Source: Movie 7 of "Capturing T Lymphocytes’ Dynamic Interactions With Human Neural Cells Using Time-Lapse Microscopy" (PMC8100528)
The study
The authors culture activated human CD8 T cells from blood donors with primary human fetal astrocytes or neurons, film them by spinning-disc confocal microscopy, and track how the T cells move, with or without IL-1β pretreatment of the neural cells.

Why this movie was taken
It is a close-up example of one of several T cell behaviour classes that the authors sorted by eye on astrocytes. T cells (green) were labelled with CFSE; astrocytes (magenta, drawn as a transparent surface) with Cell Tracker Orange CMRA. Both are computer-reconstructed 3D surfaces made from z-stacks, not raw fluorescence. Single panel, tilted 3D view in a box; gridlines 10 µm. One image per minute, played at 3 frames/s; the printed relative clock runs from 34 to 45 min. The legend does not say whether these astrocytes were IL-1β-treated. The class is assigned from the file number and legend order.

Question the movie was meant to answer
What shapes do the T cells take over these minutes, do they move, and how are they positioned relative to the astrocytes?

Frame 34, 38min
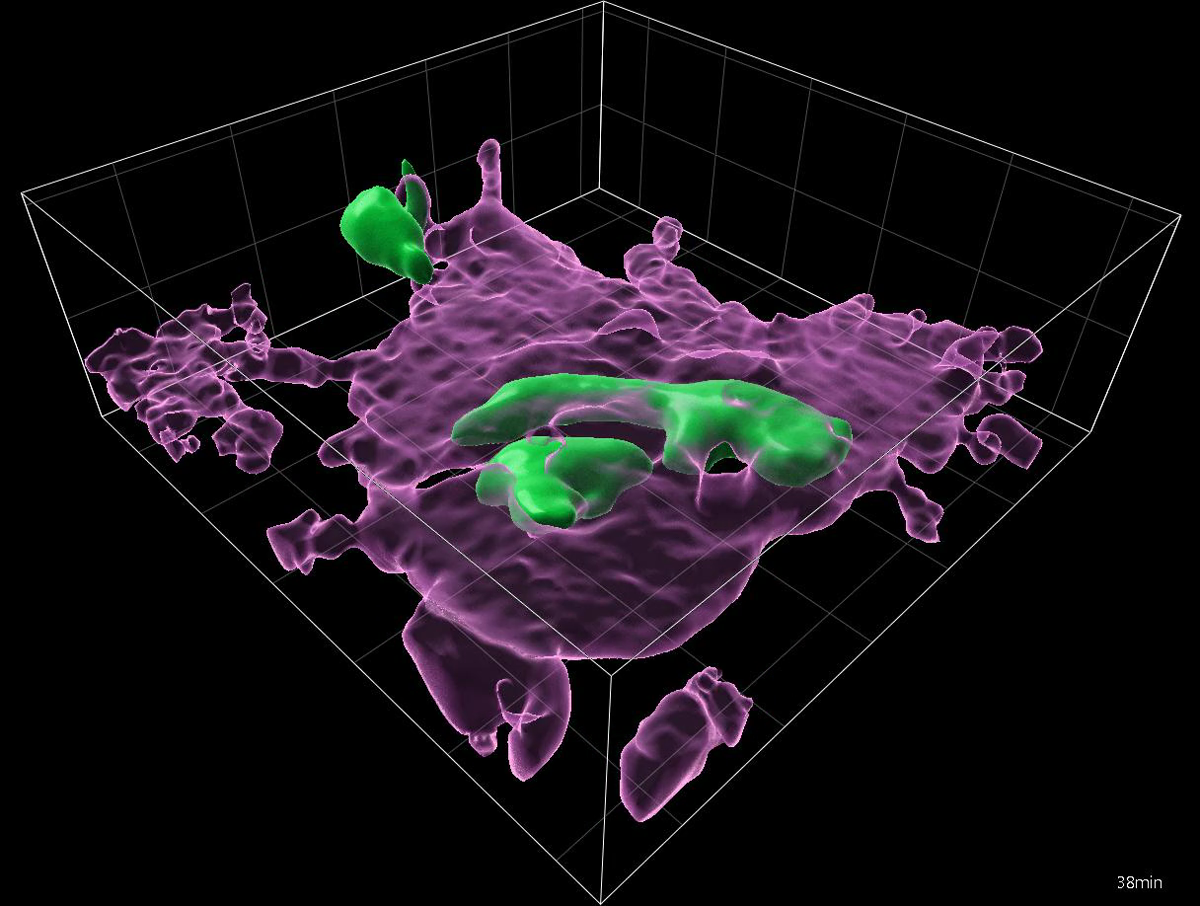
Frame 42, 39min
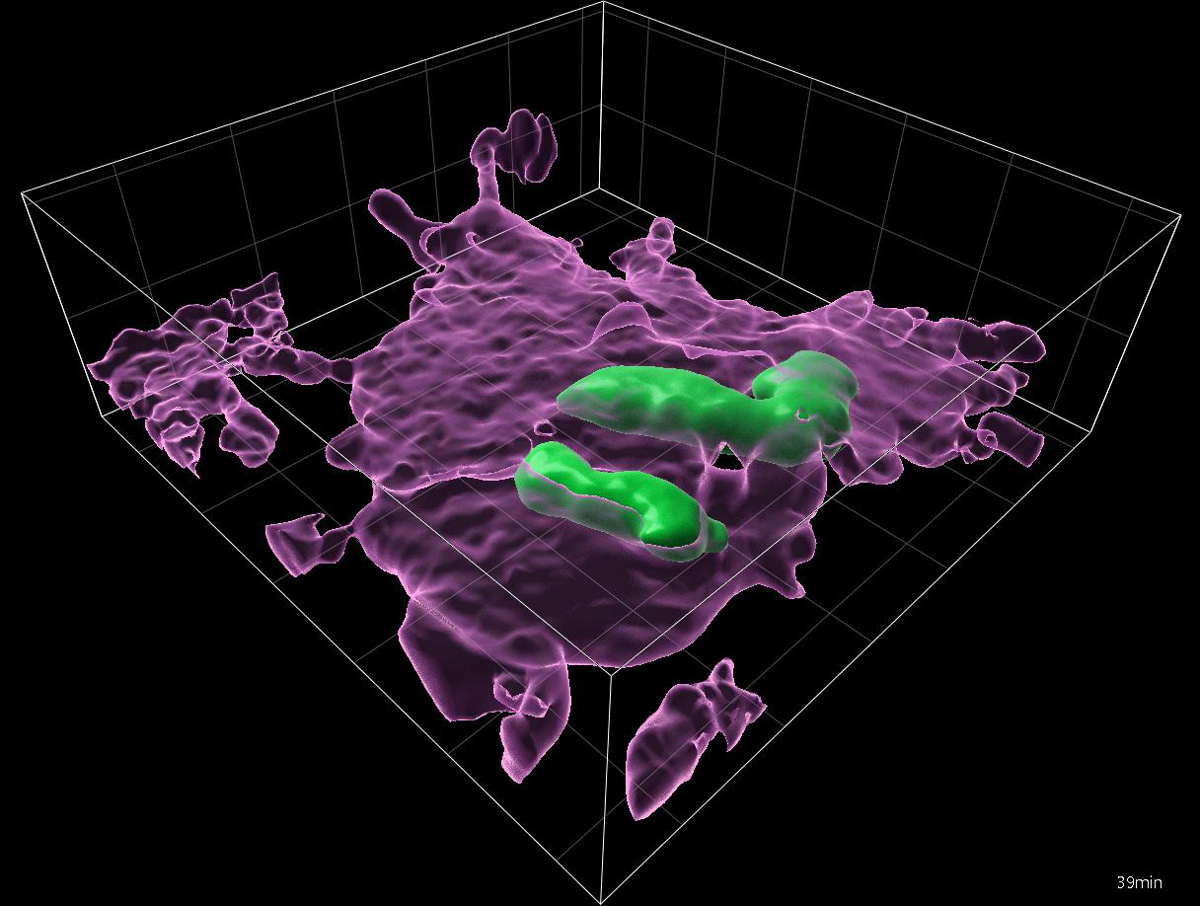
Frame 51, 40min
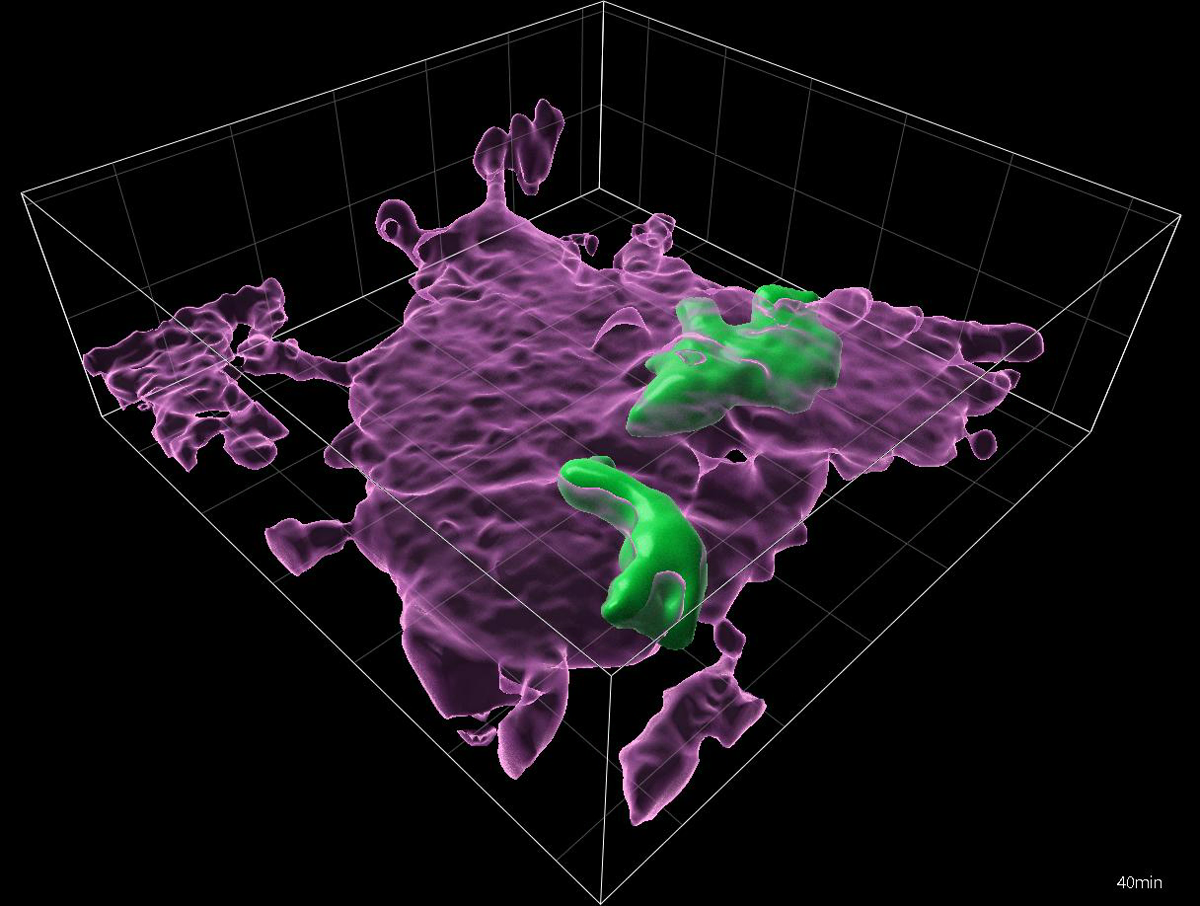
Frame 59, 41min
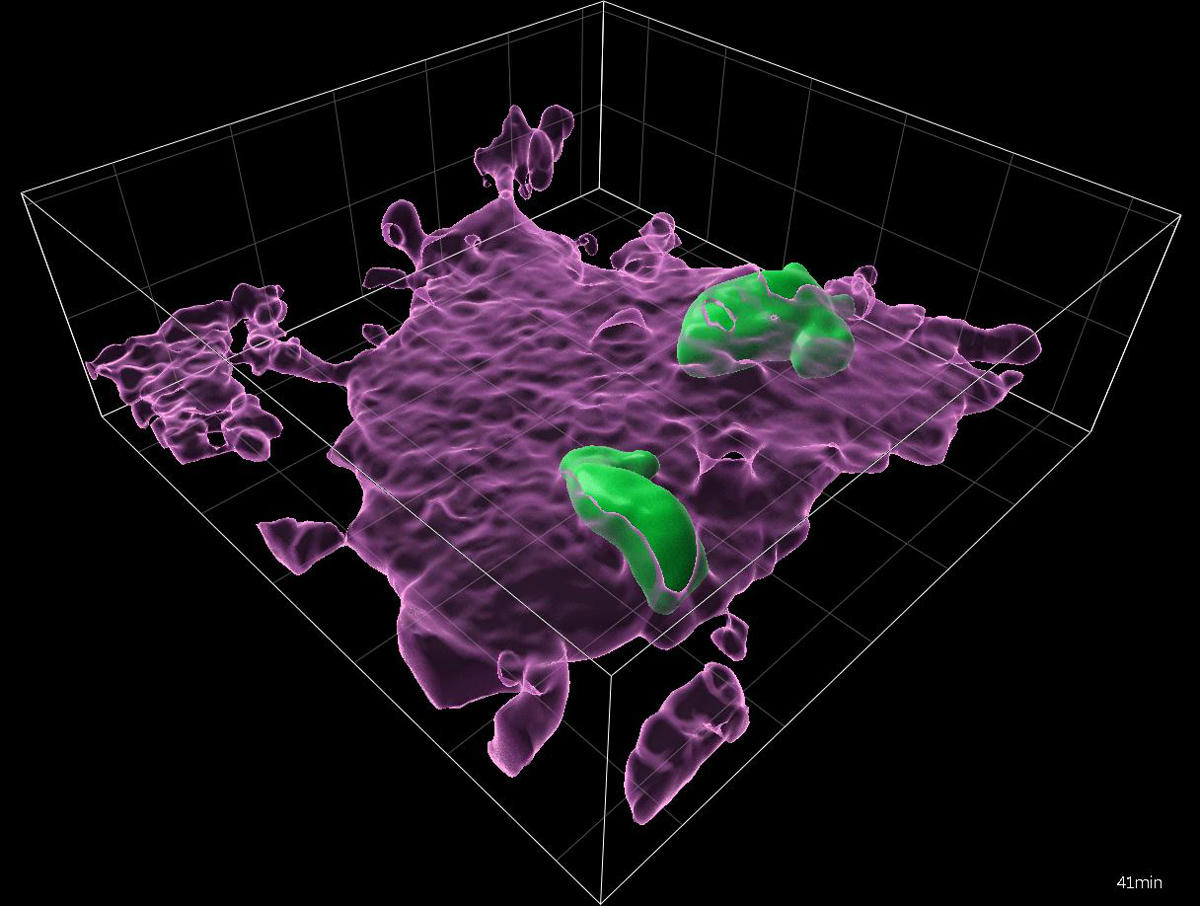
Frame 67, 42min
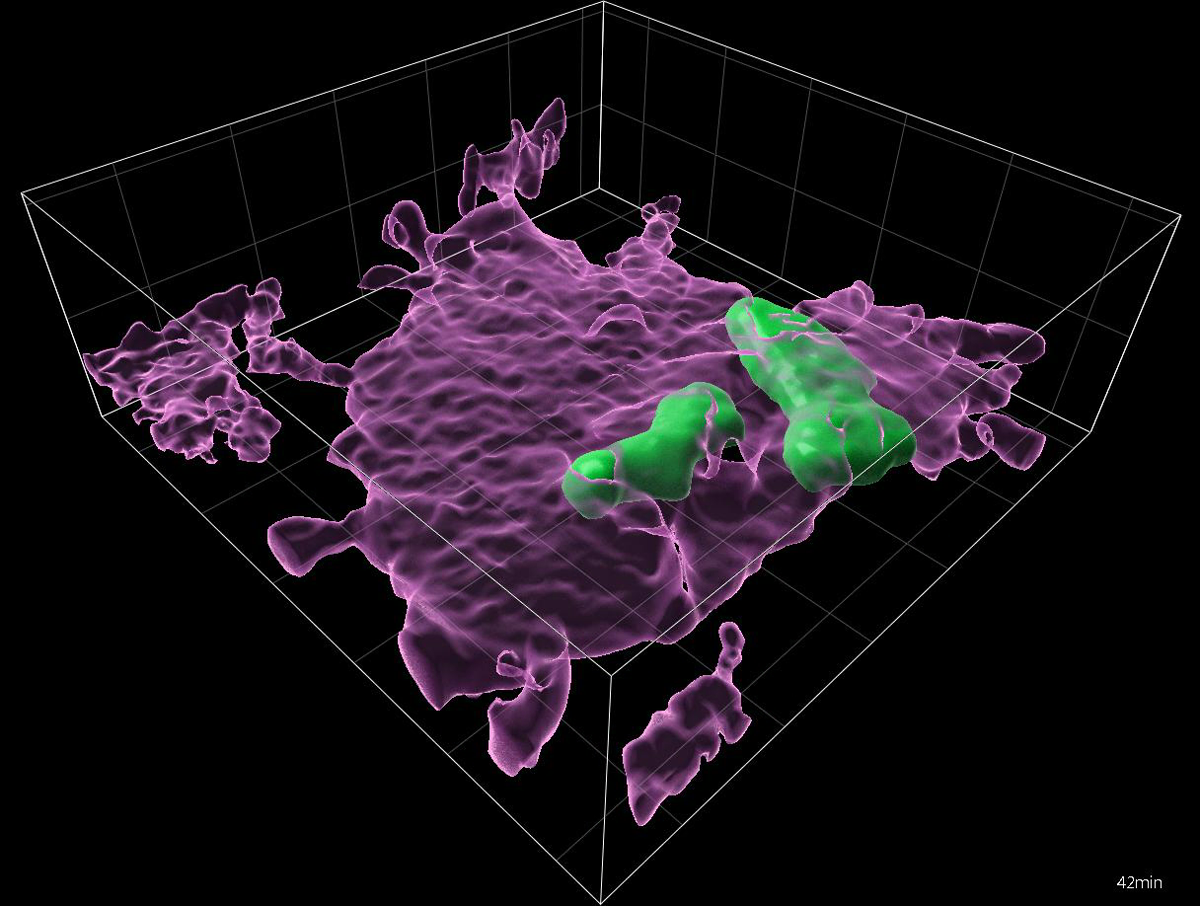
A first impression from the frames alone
A seam in the astrocyte at 38–39 min lies close to the track another T cell episode uses at 44–45 min, suggesting a reusable path. Seen: a slit at 38 min narrows to a seam at 39 min, leading to the compact then rod-shaped T cell. The line is faint or absent at 40–43 min. At 44 min a long T cell lies along nearly the same line, and at 45 min it leaves over the stretch where the 39 min seam ran, with a new seam behind it. The view is fixed, so the near coincidence is not a camera effect. Inference: T cells may follow a cryptic structure that opens and recloses, such as a border between two overlapping astrocytes or a standing fold, rather than parting the sheet at random. The 'single sheet' could then be two cells. Alternatively, an earlier T cell may leave a weakened track. This goes beyond slits forming behind T cells, because it predicts that the site is reused.

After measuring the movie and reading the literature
Possible T cell return along one astrocyte seam
In one 12-minute clip, a seam that opened in the astrocyte layer next to crawling T cells lay under a T cell again six minutes later, but this happened at one of three seams, is too close to chance to show a reusable path, and may partly be one cell coming back.

What is not shown comes first. The claim that T cells reuse a site needs an excess of returns over chance and an independent mark of the structure. The excess was tested and not found: none of 3 seams is covered more than random seams at non-adjacent minutes (P 0.19, 0.41, 0.09; pooled 0.12). The independent mark (raw stacks, membrane label, mosaic astrocytes) is not available.

What is seen is a real seam. At 38 min a slit, and at 39 min a narrow line, run from the astrocyte margin to a T cell, far stronger than the sheet's own wrinkles. It lasts to 40 min and then sinks into the texture. Two more seams appear, at 42 min (not listed by the reader) and 45 min. All 3 lie where a T cell had been one or two minutes before, as closing wakes would, although for the 39 min seam this is not better than chance (P 0.20).

The coincidence is also real, but it is one event. At 44 and 45 min a long T cell covers 59% and 93% of the old seam, with its midline within about 2 µm in projection. The 45 min overlap is unusual alone (P 0.003), the 44 min overlap is not (P 0.28), and the pair drops to 0.08 once any later pair of minutes could have been chosen. T cells pass over 84% of this part of the sheet during the clip. The new seam at 45 min continues the old one end to end; it is not the old one reopened. By the authors' arrows, the cell on the line at 44 min is the yellow one, which had already covered about 90% of it at 36 min, so this may be one cell returning.

Was the line there beforehand? A ridge close by at 34 min looked decisive in a first test, but ranks only 0.02-0.05 in a stricter one and is not above texture at 35 min. A bay in the margin marks the seam's outer end in 8 of 8 visible minutes. These are hints of a border or fold, not proof.

Other movies cannot test reuse. Movie 8 shows that a standing slit can exist with no T cell in it.

The paper reports T cells above and underneath astrocytes and shows this clip, but Figures 1-3 and the supplement text do not mark seams or measure reuse. Shared routes under a sheet are known for endothelium (PMC5810271). What would be new is only the same thing on astrocytes, and one event does not establish it.

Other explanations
(1) Pre-existing line that T cells reuse (cell border, overlap or fold), about 20%. For: 34 min ridge (rank 0.02-0.05 in the stricter test), margin bay at 8 of 8 visible minutes, 45 min overlap; Movie 8 shows a standing slit between lips with no T cell in it. Against: no ridge above texture at 35 or 41-43 min, and no excess reuse over 3 seams. Border and fold cannot be separated here.
(2) Track softened by an earlier T cell, about 10%; can combine with the wake account. For: known under endothelium. Against: the line is at texture level by 41-43 min; frames before 34 min are not available.
(3) One cell returning rather than a shared path; possible within the main account. For: the authors' yellow cell is on the line at 36 min (about 90% coverage) and again at 44 min. Against: identities between 1-min frames rest on the authors' arrows.
(4) Reconstruction artefact as the whole story, about 10%. For: deconvolved, normalised, thresholded surface with T cells displacing thin dye. Against: the line remains at 40 min after the T cell has left that stretch.

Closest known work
Nearest, opened (passages): PMC5810271. T cells under an endothelial monolayer "appeared to share common pathways" set by focal adhesions; leading cells deform the endothelium, it recovers slowly, and following cells go faster. Same: crawling under a sheet, recovery in minutes, shared routes. Differs: endothelium, adhesion imaging, many cells. Left as new: only the possibility of the same on human astrocytes, with a visible seam, from one event.
PMC10513376, opened (passages): same laboratory, machine-learning classes; no path reuse in the passages read.
Abstracts only: PMC8437435 (neutrophils go under an overlapping endothelial lip), PMC9827561 and PMC10407253 (transmigration hotspots), PMC8899531 (astrocyte JAM-A and T cells).

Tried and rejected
Camera motion or splicing: rejected.
First green mask missed the pale covered part of the 45 min cell (41%); filled mask gives 93%.
My first reading that a pre-existing line was clearly shown (0 of 200 at 34 min) did not hold at that strength: 0.02-0.05 in the stricter null, and nothing at 35 min.
Finding the raw field in Movies 3 and 4: no convincing match.
Limits: hand-traced seams (jitter tested), projected distances, free rotation in the coverage null, about 0.4-0.5 rad in the ridge null, one clip.

